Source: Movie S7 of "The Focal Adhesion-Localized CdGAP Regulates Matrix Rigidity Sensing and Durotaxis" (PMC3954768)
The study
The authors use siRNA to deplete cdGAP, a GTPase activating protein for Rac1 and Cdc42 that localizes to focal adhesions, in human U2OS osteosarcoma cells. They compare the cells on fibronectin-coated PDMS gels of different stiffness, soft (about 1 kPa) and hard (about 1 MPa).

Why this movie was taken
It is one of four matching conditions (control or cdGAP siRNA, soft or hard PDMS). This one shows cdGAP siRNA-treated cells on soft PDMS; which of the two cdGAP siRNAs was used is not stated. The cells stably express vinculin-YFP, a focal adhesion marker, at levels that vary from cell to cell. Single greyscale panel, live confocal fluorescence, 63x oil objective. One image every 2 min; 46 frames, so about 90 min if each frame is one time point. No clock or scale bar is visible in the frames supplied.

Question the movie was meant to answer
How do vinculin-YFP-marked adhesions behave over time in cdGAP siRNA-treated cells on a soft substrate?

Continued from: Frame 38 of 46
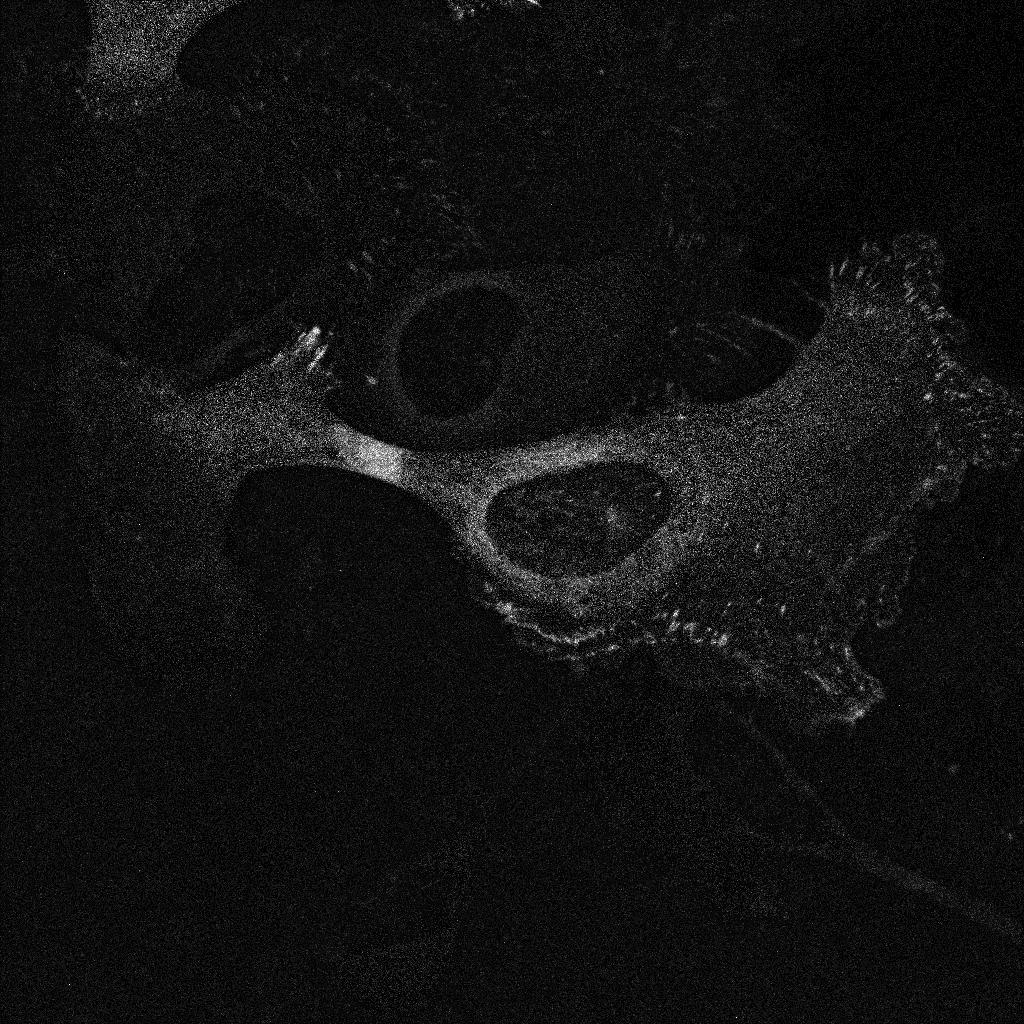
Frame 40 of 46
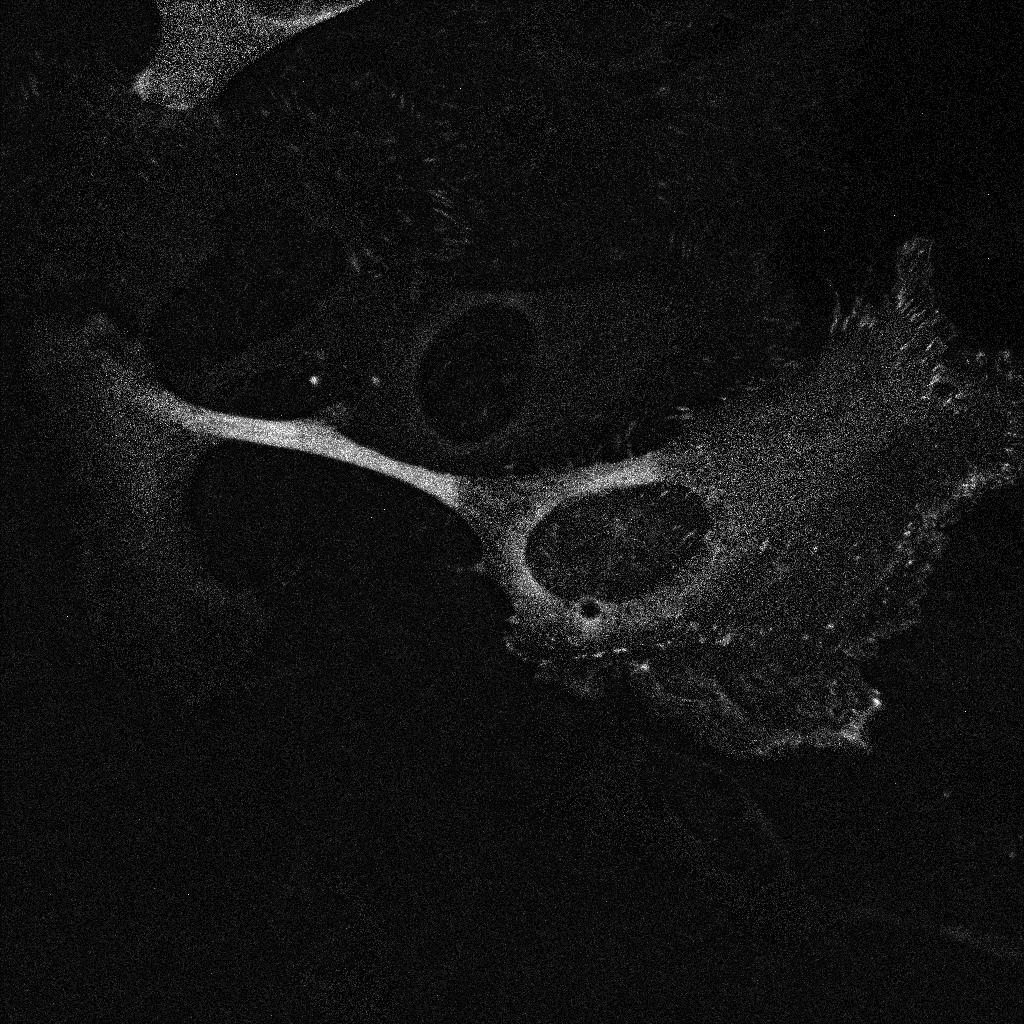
The large cell loses its strongest rear grip but keeps a long tether. The bright streaks at the far corner vanish within 2 min as that edge collapses, leaving a spot that then drifts toward the stalk, so it may be a remnant still held by an unseen thread. If those streaks carried load, as I suggested, vinculin recruitment did not save them. The arm becomes a taut, diffusely bright cord, probably cytoplasm gathered into a thicker strand, whose far end still holds while the nucleus moves away.

Beside the nucleus, where ruffles had folded, an irregular vinculin-free space appears, then rounds up and shrinks within 2 min. That fits a macropinosome, though its closure was not captured. The ruffles leave a row of short adhesions, while lamella spreads beyond them with few contacts except at its tip. The front's opposite lobe narrows to a finger flanked by radial streaks.

The tailed cell's blunt end sheds its fringe of streaks and draws into a narrower foot.

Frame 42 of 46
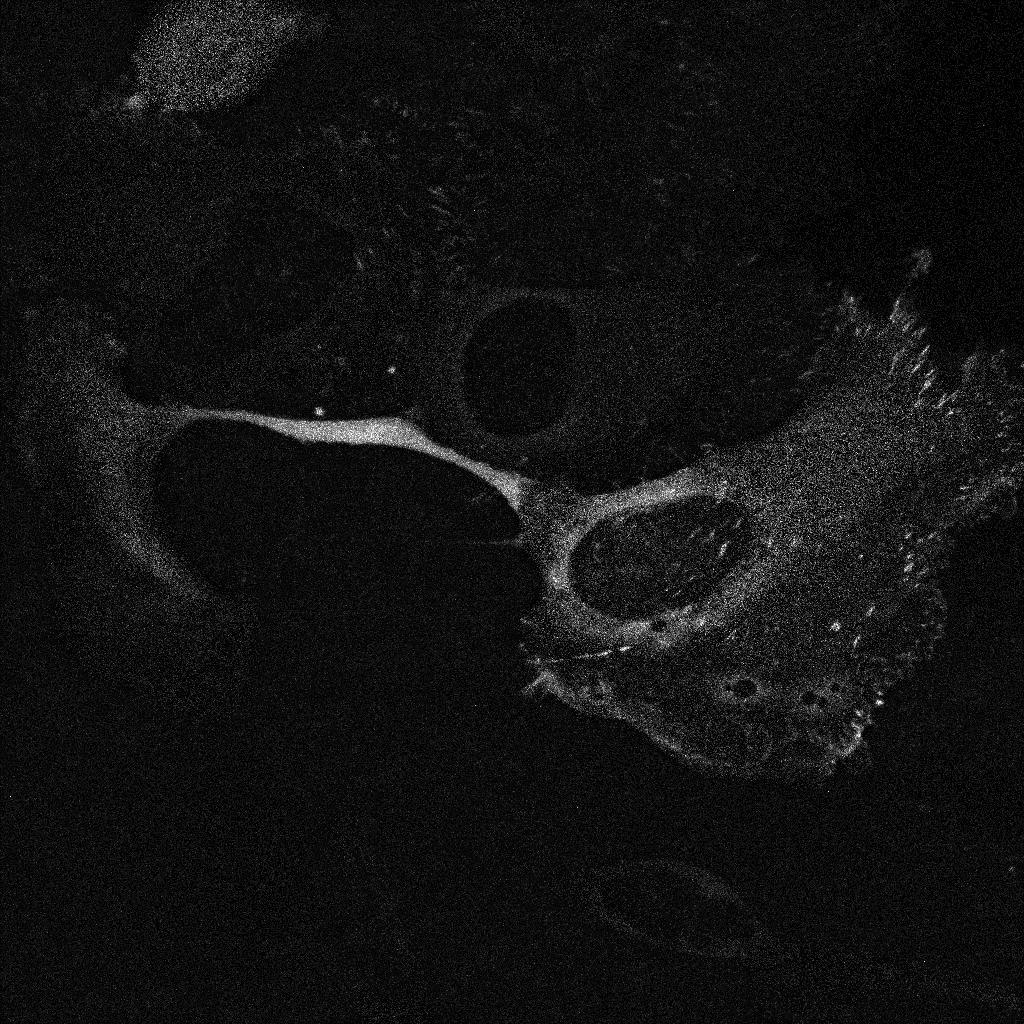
The large cell turns its ruffled lower lobe into new endocytic compartments while the nucleus keeps moving forward. The folds flatten into a continuous edge within about 2 min, with an irregular, vinculin-poor space behind it. By the next frame that space has rounded up and others lie nearby, with brighter surroundings. Probably closing ruffles trapped fluid as macropinosomes. The older one shrinks again beside the nucleus.

The short adhesions left below the nucleus align into a thin, nearly continuous line that holds as the rear draws in, consistent with tension along a shared actin bundle. Streaks sharpen beneath the leading half of the nucleus, probably adhesions it is sliding over, and others line the opposite lobe as its finger thins to a knobbed strand.

The tether thins toward its far end while its swelling persists, probably as cytoplasm redistributes. It still joins a faint sheet whose edge withdraws from the cell, so this may be a spread foot or an adjoining neighbour.

The tailed cell's foot loses its drawn-out edge and rounds up, holding one corner contact.

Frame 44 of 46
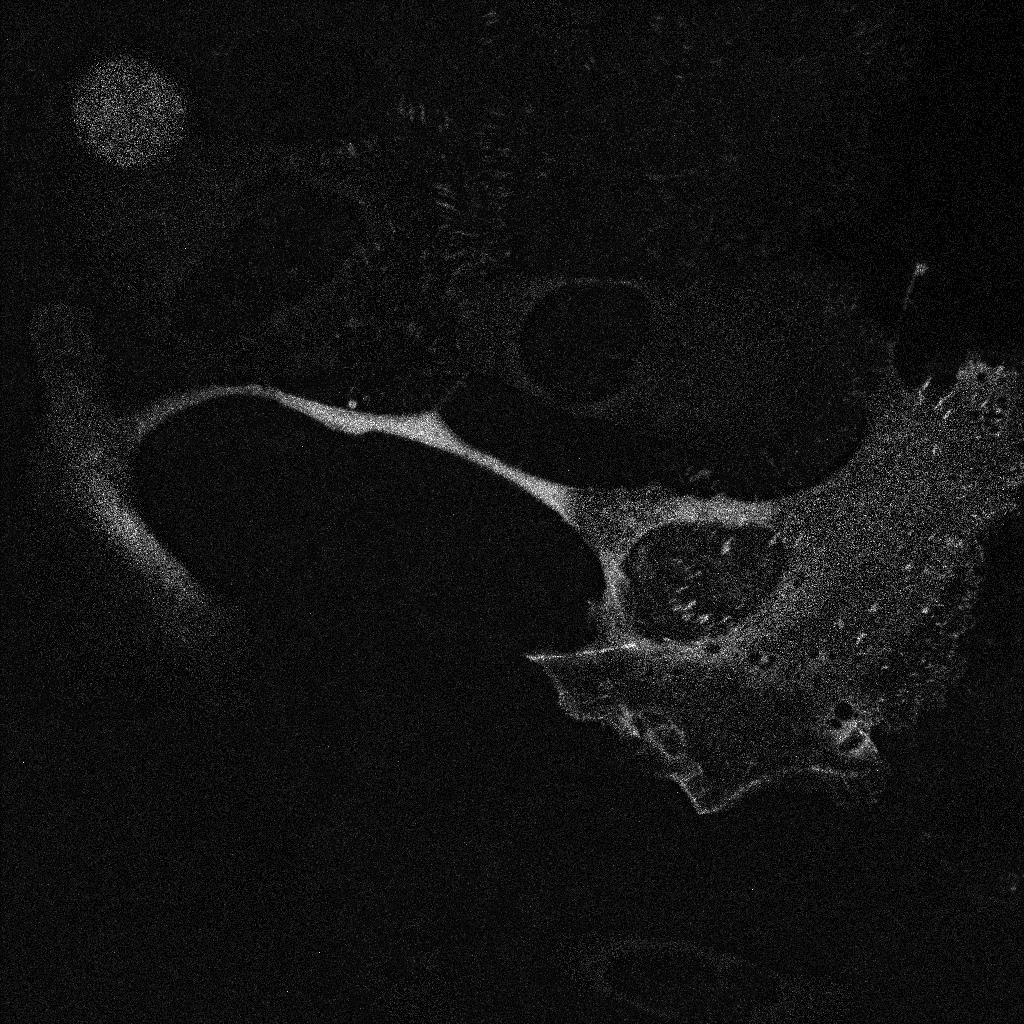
The large cell strips anchorage from two flanks while the nucleus keeps advancing. In the lobe beside the finger, radial streaks persist for 2 min, then most vanish as the edge collapses, leaving a few contacts and a knobbed retraction fibre. The thin line below the nucleus instead brightens and keeps its outer tip as the rear draws in around it, supporting a load-bearing adhesion.

The lower lobe folds strongly, then caves in along one side while its tip pushes out. At the front corner, ruffles replace bright contacts and surround rounded spaces; older spaces shrink and move inward, as macropinosomes would. The streaks beneath the nucleus hold roughly in place as it slides over them.

The faint neighbour peels away from the tether, opening a gap and leaving a thread at the tether's kink, so cell-cell attachment may help hold it. The sheet at the tether's far end narrows but remains joined.

Within 2 min the tailed cell's foot loses its visible link to the body beyond the view, and then its corner contact, and becomes a smooth, isolated disc. It is unanchored in this plane, but it could be a rounded rear joined out of focus, a shed fragment, or the base of a whole cell rounding up, for example before division.

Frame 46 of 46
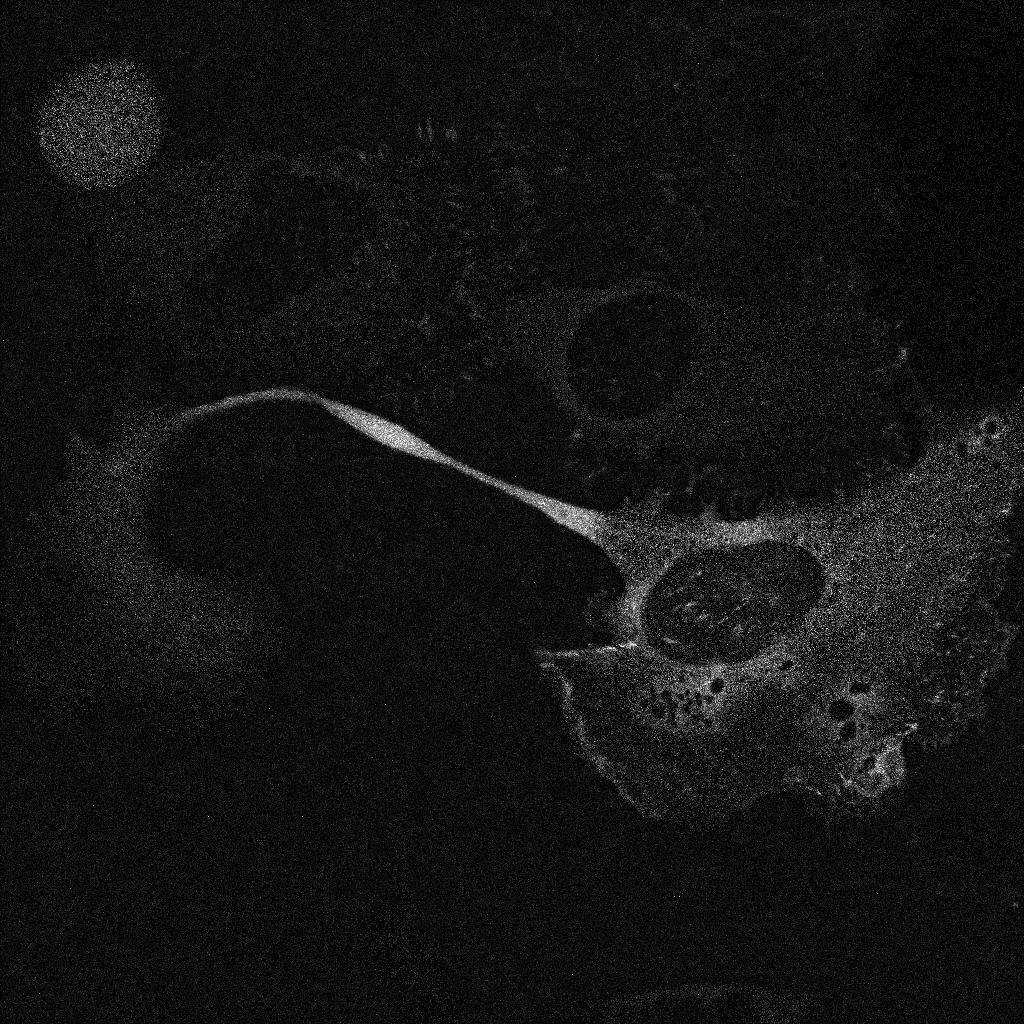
The large cell converts its folded lower lobe into macropinosomes and then spreads it again. Within 2 min the ruffles give way to a cluster of small, rounded, vinculin-free spaces. These gather beside the nucleus, while the lobe's side bulges out behind a vinculin-rich rim with few adhesions. This strengthens the macropinosome reading, though fluid uptake was not tested.

The thin adhesion below the nucleus keeps its outer tip while the nucleus advances past it. By contrast, the streaks beneath the nucleus hold for 2 min, then dim and thin, and the radial streaks near the former finger are gone. Turnover remains uneven, but neighbouring cells' adhesions dim too, so focus probably contributes.

The tether's kink straightens as its thread to the faint neighbour disappears, supporting a sideways pull from cell-cell attachment. The neighbour then spreads into the gap. The tether still holds at its far end, where the sheet fades.

The tailed cell's disc drifts and its outline widens in area by about a fifth, still without adhesions. It is unanchored here; swelling, rounding of a larger cell body or a focus change could each widen it.

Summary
Integrin adhesions anchor these cdGAP-depleted cells to the soft gel and link it to actin. Vinculin-YFP marks both adhesions and a diffuse cytoplasmic pool. Protrusion builds contacts that contraction, probably by actomyosin, loads and often tears free.

At 0 min both main cells are spread and fringed with adhesions. By 14 min the large cell has rebuilt its margins, while the tailed cell moves body-first and veers toward a side lamella. The tailed cell's rear retracts almost completely by about 24 min, and from about 34 min its nucleus returns to its original heading. By 32 min the large cell advances away from an adhesive arm. The arm lets go at about 40 min, most of it merges with the body by 48 min, and its last strand is absorbed by 54 min. At about 48 min the nucleus stops moving with the first front and turns back toward a later one; by 74 min the former front is becoming a stalk. Ruffles enclose rounded spaces, probably macropinosomes, at 34-38 min and again from about 76 min. At 90 min a long tether still joins the cell to a faint sheet.

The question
Adhesions form, shift and disassemble throughout, and most are short-lived. Over the first 64 min, about 40% of detected adhesions still overlap one 2 min later (11% by chance) and about 5% after 10 min (4% by chance). In the matching control movie on soft gel the figures are about 85% and 42% (31% by chance), with bright adhesions ringing the margins. The cdGAP siRNA cells on hard gel also turn over quickly (about 51% after 2 min, 29% by chance), unlike the hard-gel control (82%, 27% by chance). In these four fields, fast turnover therefore goes with cdGAP siRNA rather than with stiffness. Cell movement, brightness and crowding differ between fields and affect this measure.

Lifetimes still vary. Many marginal contacts last only minutes (frames 1-4). One long adhesion beside the lower margin lengthens and brightens until frame 8 and is nearly gone by frame 15, at about 28 min. Contacts beneath the nucleus stay nearly fixed as the cell moves over them (frames 17-20, 42-44). So these cells can still assemble elongated, vinculin-rich adhesions on soft gel. One field per condition cannot prove cause; replicates, knockdown confirmation, rescue and tracked lifetimes are needed. In podocytes, CdGAP knockdown raised basal Rac1 and Cdc42 activity but gave larger adhesions (PMC9636259), so the effect may depend on cell type.

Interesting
1. Ruffles repeatedly give way to rounded, vinculin-free spaces that move inward, and some shrink (frames 18-31 and 39-46). I am fairly confident that they are macropinosomes, but not that cdGAP loss causes them. Higher Rac1 activity could promote ruffling, but in macrophages sustained Rac1 activation stalls the cup and closure needs Rac1 to switch off (PMC8203412), so losing a GAP might even hinder closure. Fluorescent dextran uptake, with controls and cdGAP rescue, would test this.

2. Some adhesions brighten or lengthen as their edge draws in, just before release (frames 10-13, 31-38), while others hold (frames 42-46). Tension may recruit vinculin until the bond to matrix or talin fails. The link is not simple elsewhere: vinculin tension and adhesion area correlate positively in mid-sized adhesions but negatively in small and large ones (PMC4491829). Confidence is moderate, because crowding or focus could mimic brightening. Traction-force imaging with a vinculin tension sensor and mild myosin inhibition would test this.

3. The tailed cell's foot becomes a smooth disc with no visible nucleus, adhesions or connection to a body (frames 43-46), and it widens by about a fifth in the last 4 min. It could be a rounded rear joined out of focus, a shed fragment, or the base of a whole cell rounding up, for example for mitosis. Confidence is low. A wider field, z-stacks, and membrane and DNA dyes would distinguish these.

